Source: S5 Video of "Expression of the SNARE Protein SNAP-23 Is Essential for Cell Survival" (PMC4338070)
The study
SNAP-23 takes part in membrane fusion and exocytosis. The authors made mice with a floxed SNAP-23 transgene, which Cre recombinase can delete, and test what deletion does in lymphocytes and in mouse embryonic fibroblasts (MEFs).

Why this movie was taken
It is one of the control films. The MEFs are captioned SNAP-23 fl/+ (floxed transgene plus one normal SNAP-23 allele, which Cre does not delete), line 75.2, infected with retrovirus expressing GFP and Cre. Green is GFP, marking infected cells; grey is differential interference contrast, which also shows GFP-negative cells. Single panel, 20x confocal, 1 µm optical slice, 0.44 µm per pixel at acquisition, 37°C stage. Filming began 4 days after infection. Stated timing is one image every 30 min over 30 h, but the file has 139 frames, more than this predicts, so time per frame is unsure. No clock or scale bar is seen. A figure legend lists 75.2 as fl/-, conflicting with this caption, so the genotype label is not fully certain.

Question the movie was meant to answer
How do the shape, position and condition of GFP-positive and GFP-negative cells change, if at all, during filming?

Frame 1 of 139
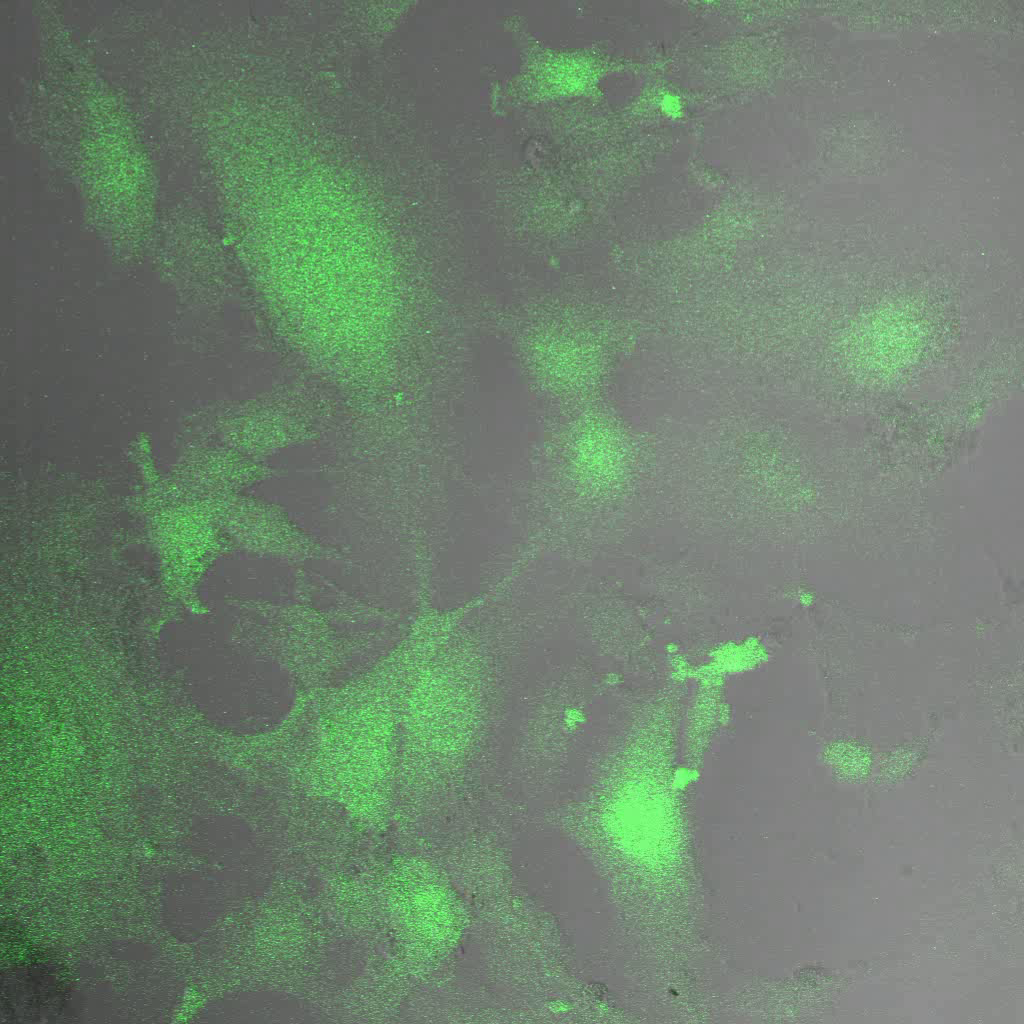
These mouse embryonic fibroblasts live by adhering to the dish, spreading and crawling, with actin pushing the edge forward while vesicles fuse with the plasma membrane to deliver new lipid, integrins and secreted matrix. SNAP-23 is a plasma-membrane SNARE; in other cells it bundles with syntaxin and a vesicle VAMP to drive that fusion. Here Cre should remove only the floxed copy, leaving a normal allele. If the caption's genotype is right, the film tests whether infection, Cre, GFP and imaging are themselves harmful while SNAP-23 is still made.

Four days after infection, many cells are expressing GFP and most of these look attached and well spread: broad, flat bodies, some spindle-shaped, with tapering processes reaching toward neighbours. GFP fills the cytoplasm diffusely, and its level varies widely between cells, probably reflecting differences in viral integration and expression, and also how much of each cell lies in the thin optical slice. A few small, intensely GFP-bright, ragged pieces near the brightest cell on the lower right may be retracted or dying cell remnants, so some loss may have preceded filming. The rounded GFP-free areas between cells could be bare substrate or uninfected fibroblasts; the weak DIC contrast does not settle which.

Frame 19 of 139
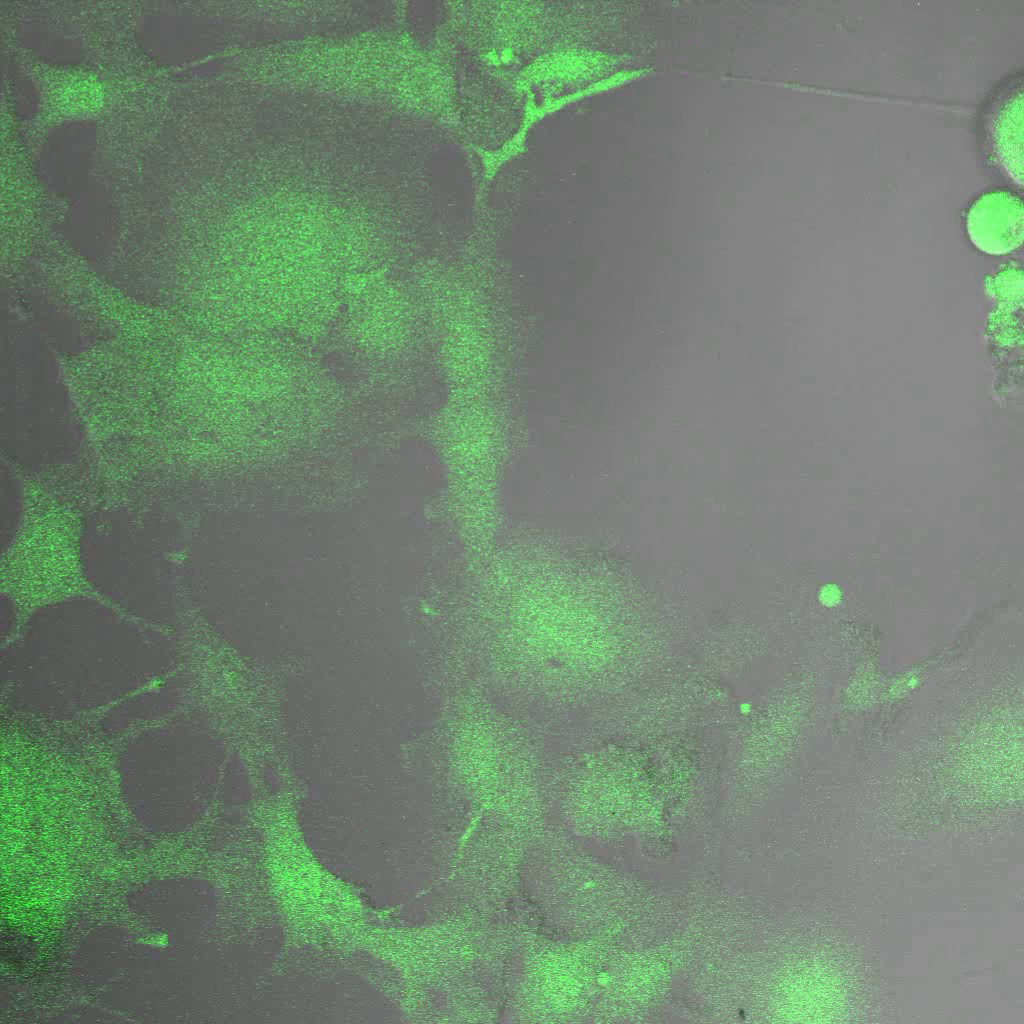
These control fibroblasts are crawling and remodelling their attachments, with some cells rounding up and then following different fates. The brightest cell at lower right contracted, broke into lobes and blebs, stayed a compact ball for several frames, then abruptly lost its GFP, leaving only dim, granular material. This resembles apoptosis, in which actomyosin squeezes the cortex into blebs, with the membrane finally rupturing, although no death marker confirms it.

Blebbing alone was not fatal: to its left, a fibroblast rounded on a thin tether, became a cluster of small bodies in the next frame and was spread again one frame later. Blebs also occur during cytokinesis and spreading in other cells [PMC6391022]. The large upper-left fibroblast retracted, rounded and spread again, and two broad, adjacent GFP-positive bodies now lie there. To its right, another rounded cell on a thin tether became two end-to-end bodies, then flat cytoplasm, as expected of mitosis. Without a nuclear label, neighbours moving in remain possible.

Late in the interval, cells on the upper right withdrew, leaving smooth, probably bare substrate crossed by a thin tether, with round and blebbed cells at its far edge. If the genotype is right, such death does not require SNAP-23 loss.

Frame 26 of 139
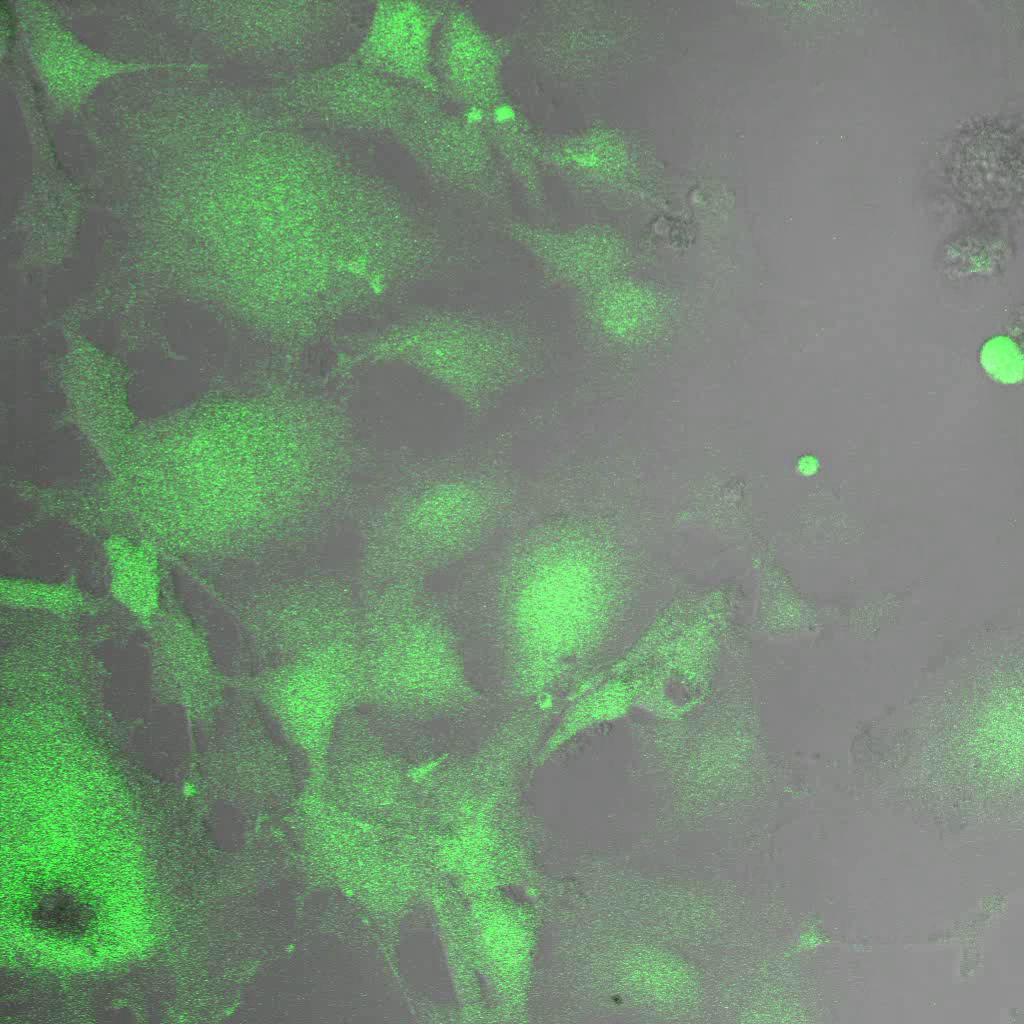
Death and probable division are proceeding side by side in this control culture. A large rounded fibroblast at the upper right, full of GFP in one frame, was a granular, almost GFP-free remnant in the next, and a neighbour followed two frames later. This probably marks plasma-membrane rupture, which lets soluble GFP escape, and in cells dying by apoptosis would be secondary necrosis. A nearby ball still holds its GFP, so its membrane is probably intact. Near the lower edge, another spread cell retracted into an angular, intensely bright body, blebbed, fragmented and largely disappeared within about five frames.

On the left, a spread fibroblast rounded into an oval, was replaced one frame later by two compact, adjacent bodies, and these moved apart and flattened, strongly suggesting mitosis and daughter re-adhesion. Meanwhile, GFP-positive cells crawled into the central gap, which supports bare substrate there, and others advanced into the upper-right clearing. If the genotype is right, surviving infected cells retain motility and adhesion despite considerable background death.

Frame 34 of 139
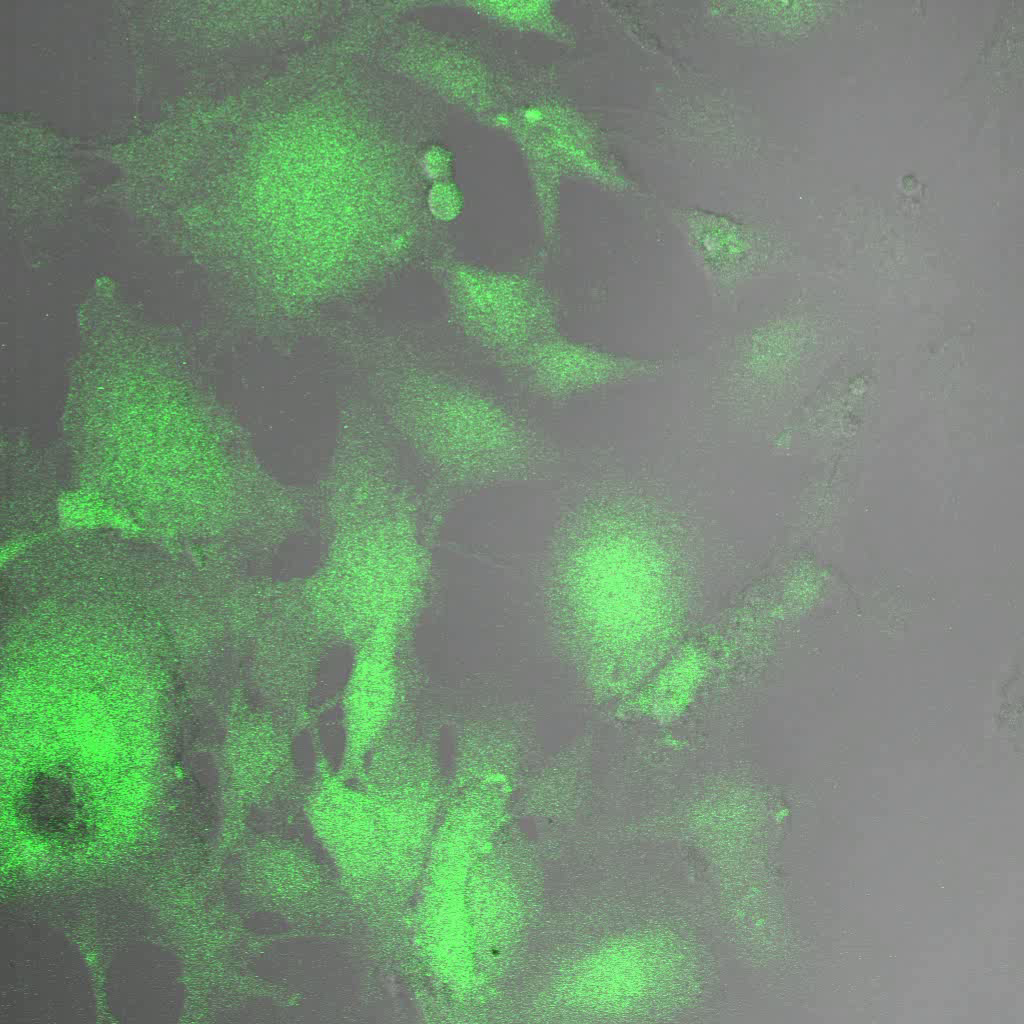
The surviving fibroblasts keep crawling and pulling free of one another. In the centre left, a broad cell drew its body away from the cells below, elongating while thin strands stayed anchored, as when rear adhesions release more slowly than the body contracts. Two dim cells moved farther into the upper-right clearing, whereas the large, bright fibroblast near its lower edge elongated and left view, as did the dead remnants nearby.

Beside the large upper-left fibroblast, a neighbour gave a clear division sequence: it shrank to an angular body, became a smooth ball in the next frame, then two similar-sized, touching bodies for two frames. A small bleb on one of them fits cytokinesis too. The small bright scraps nearby were there before it rounded, so they are not its fragments.

The very bright cell at lower left shifted upward, carrying its GFP-poor, granular zone along. This zone therefore belongs to or sticks to the cell, perhaps a vacuole, engulfed material or attached debris; a nucleus is less likely because free GFP normally enters it.

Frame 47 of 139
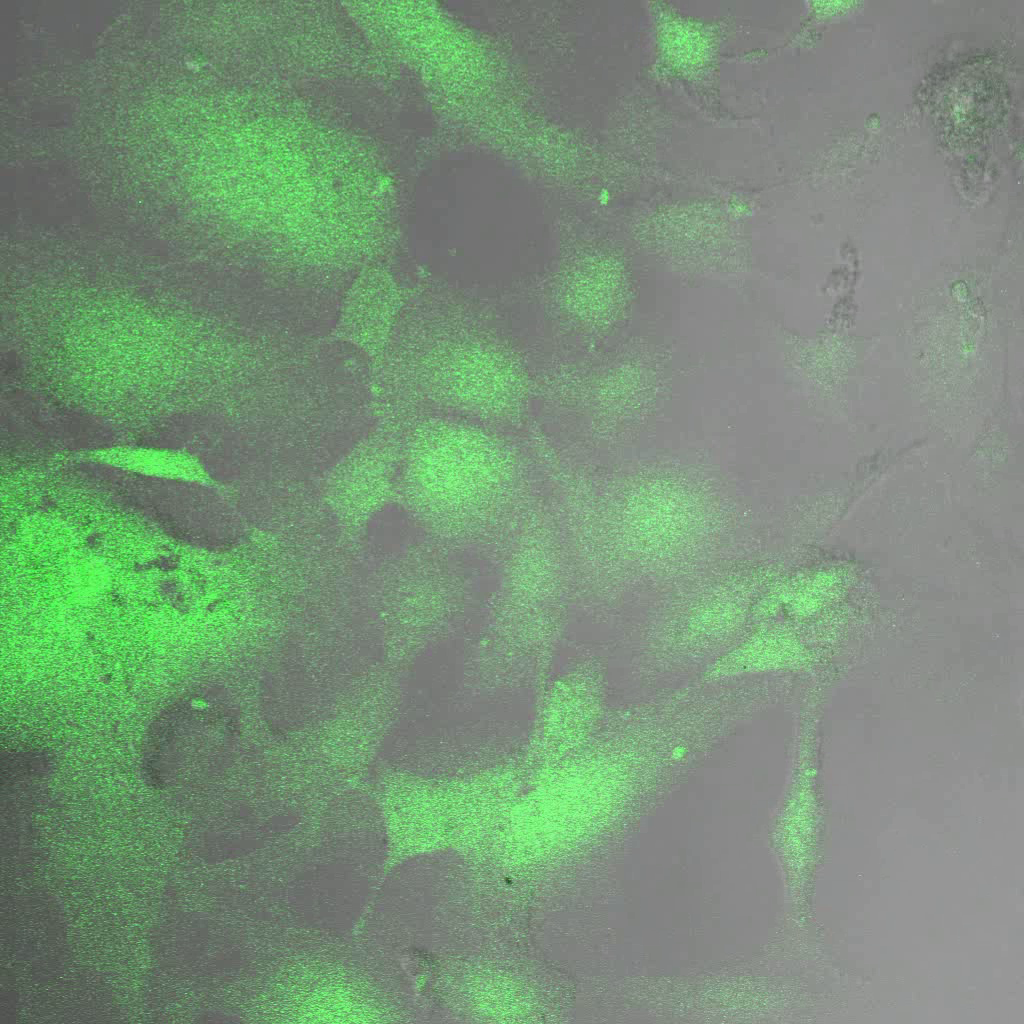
Division is frequent among these fibroblasts, and some divisions or rounding events look violent enough to be mistaken for death. In the centre left, the elongated cell shortened into two similar-sized, end-to-end bodies with fine retraction fibres, and spread cells soon replaced them, so cytokinesis is likely. At the right, a dim cell contracted, became two bodies one frame later and flattened in the next. The pair beside the upper-left fibroblast flattened at once, supporting daughters.

The bright central-right fibroblast contracted, then broke into intensely bright, uneven blebs strung along tethers. Within two frames the blebs were gone, leaving no granular remnant, and thin and spread GFP-positive cells occupied its formerly bare site. Blebbing through division or detachment, followed by re-spreading, fits better than apoptosis, though neighbours could also have moved in.

At the upper-right edge, a round GFP-positive cell became two balls, and then a granular mass more than twice as wide as either moved into view over them. It is probably older debris rather than their remains.

The brightest cell at left stayed spread while its single dark zone became several small patches. Breakup of a vacuole or engulfed material would explain this.

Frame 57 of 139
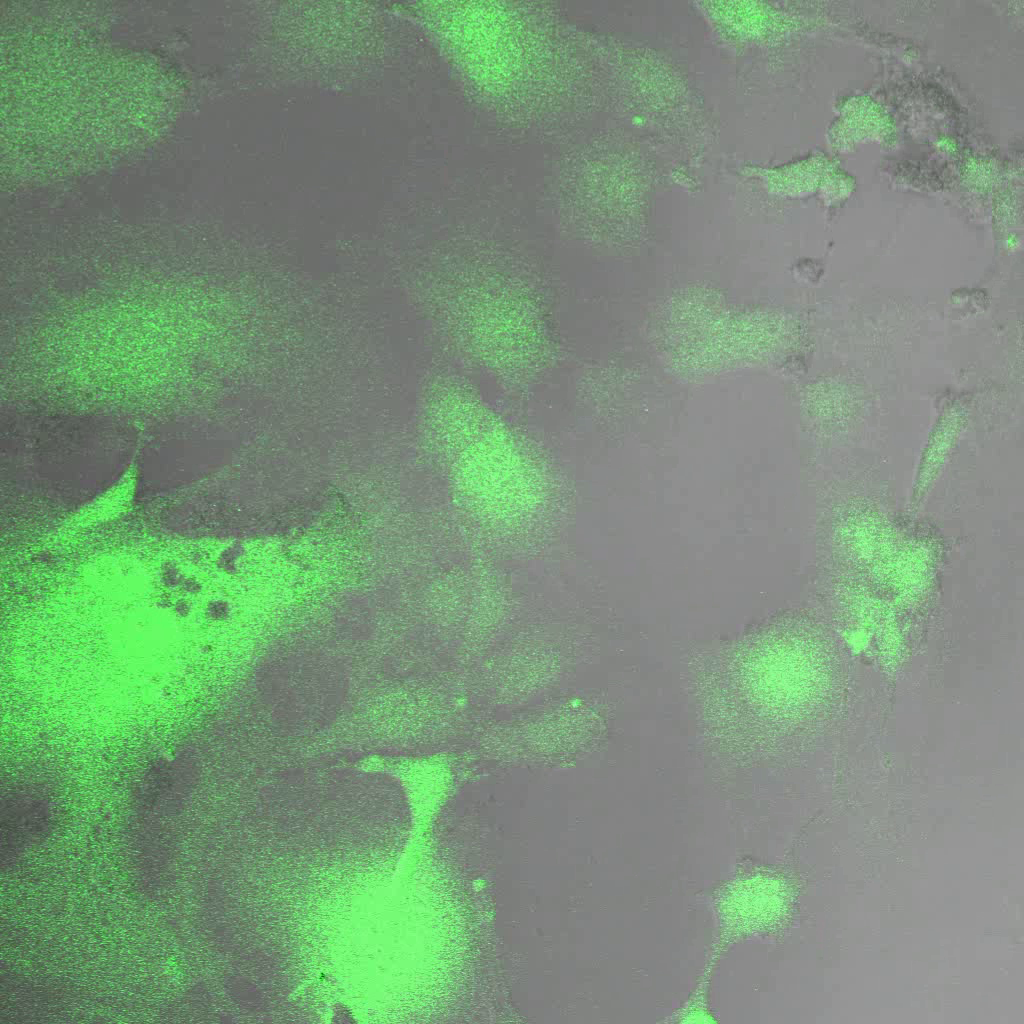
Division is now the clearer theme, because one GFP-positive fibroblast gives almost a textbook sequence. In the centre, a cell rounded up, became two similar-sized bodies one frame later, and then only flat, spread cells lay there. This fits mitotic rounding, cytokinesis and rapid daughter re-adhesion. At the upper right two more cells probably divided. One GFP-positive cell emerged from the granular mass, rounded into a smooth ball and became two small adjacent bodies that flattened; a living cell had evidently lain against or beneath that debris. A dim spread cell on the other side of the mass contracted into an oval, then became two irregular bodies.

Survivors also kept crawling. The bright lower fibroblast shifted downward and its concave neighbour was drawn into a narrow neck, suggesting tension between persistent adhesions, while other cells parted and widened the central-right gap. The right-hand cluster crumpled into bright, GFP-retaining lobes, which could be blebbing or crowded daughters. In the brightest cell, the GFP-excluding patches became rounder but persisted, favouring vacuoles or engulfed material.

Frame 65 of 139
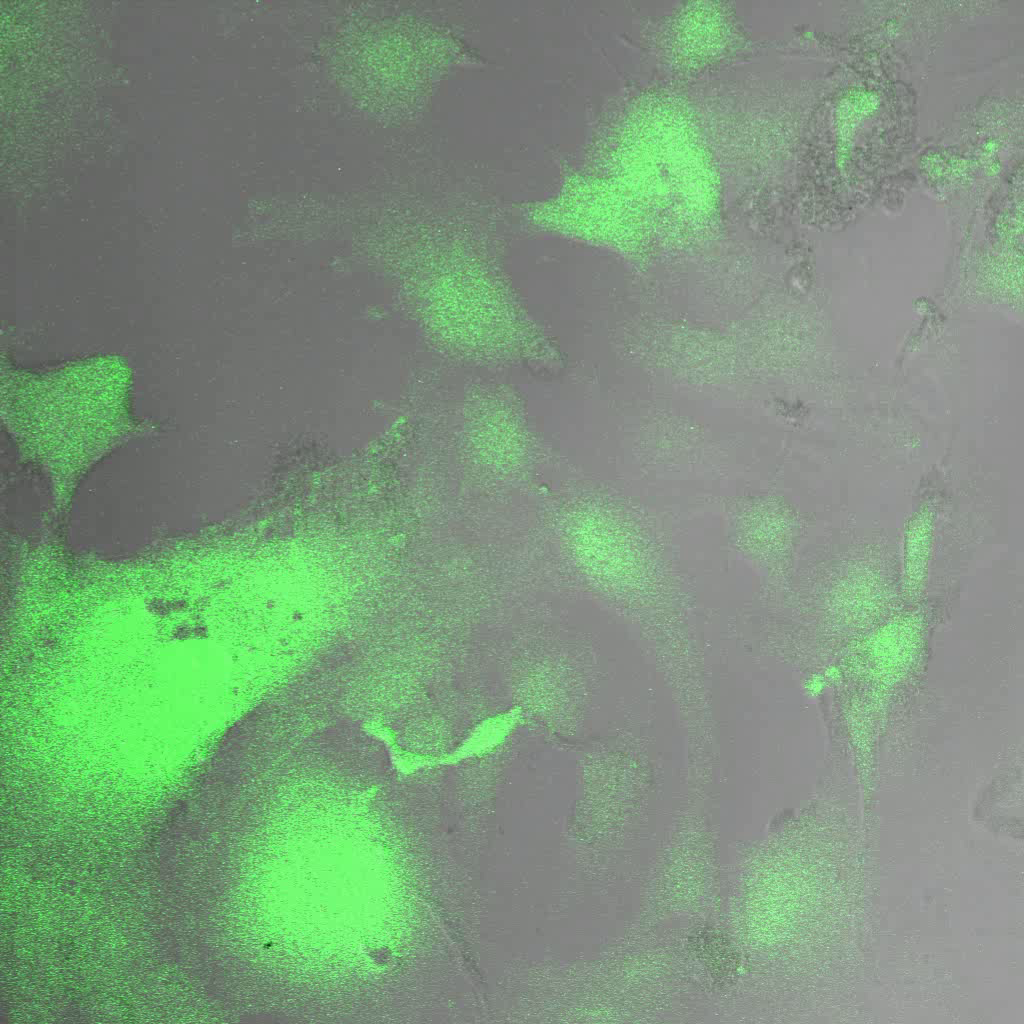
Traction now exceeds adhesion in several of these fibroblasts. The bright lower cell's neck thinned steadily and then broke, leaving a short stub on the rounded-off body and a curved GFP-positive strip stuck among its neighbours. Either a trailing process tore away while its adhesions held, or a small separate cell, the concave neighbour, was pulled off it.

The broad left-hand fibroblast collapsed within one frame into an angular body held by pointed attachments, baring the substrate. Such actomyosin-driven retraction could precede either division or death. By contrast, the right-hand cluster drew out into tapering, GFP-positive cells, so at least some of it was alive. Above the strip, a cell contracted, became two small bodies and flattened, probably a division.

Two cells probably died. At lower right, the tethered cell became a ball, lost its GFP by the next frame, and a granular, GFP-poor patch then appeared near its site. At upper right, a swollen oval cell beside the debris likewise became a granular remnant, suggesting membrane rupture.

Other fibroblasts crawled into the central gap, so infected survivors remain motile. In the brightest cell, the GFP-excluding patches regrouped but persisted, consistent with mobile vacuoles or engulfed material.

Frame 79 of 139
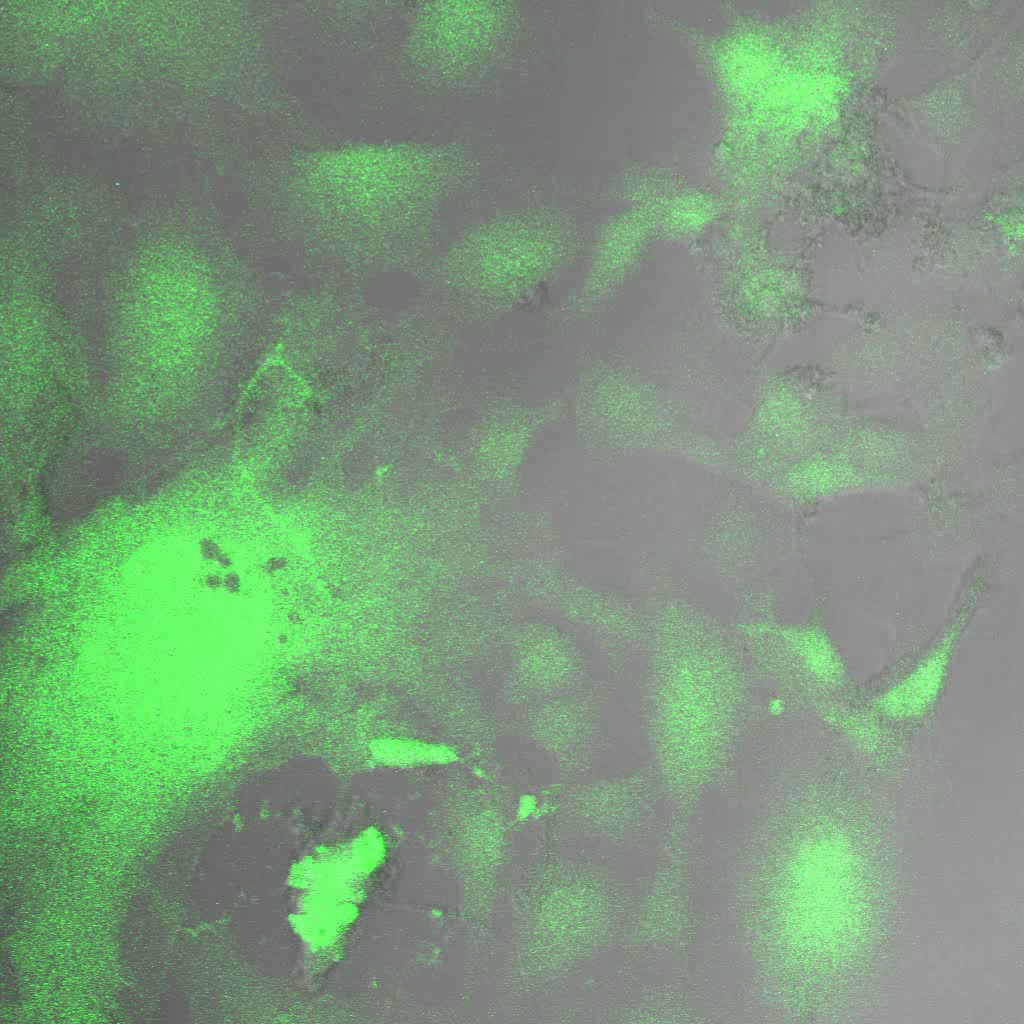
Division dominates this interval: about seven fibroblasts rounded and became pairs or paired re-spreading cells. The collapsed left-hand fibroblast became a ball, then spread again into two broad, adjacent cells, favouring mitosis over death. Two cells at upper right, one at top centre, two in the centre and one at lower right each contracted and gave two similar-sized bodies that flattened within a few frames, consistent with cytokinesis and re-adhesion. So many divisions show that infected cells still cycle.

The bright lower cell stayed broad for most of the interval, then contracted into a smooth ball, leaving GFP-positive scraps and retraction fibres on bare substrate. It stayed round for two frames, then became jagged and lobed. Smooth rounding fits mitotic entry, and jagged lobes could be an abnormal division or apoptotic blebbing; movement during the scan may exaggerate them. Its GFP is retained, so its membrane is probably still intact and its fate is open.

The GFP-positive strip repeatedly shortened, branched and elongated, so it is not merely a passive torn process: it is a small living cell or a still-contractile cell fragment. The brightest cell remains spread, its GFP-excluding patches persisting.

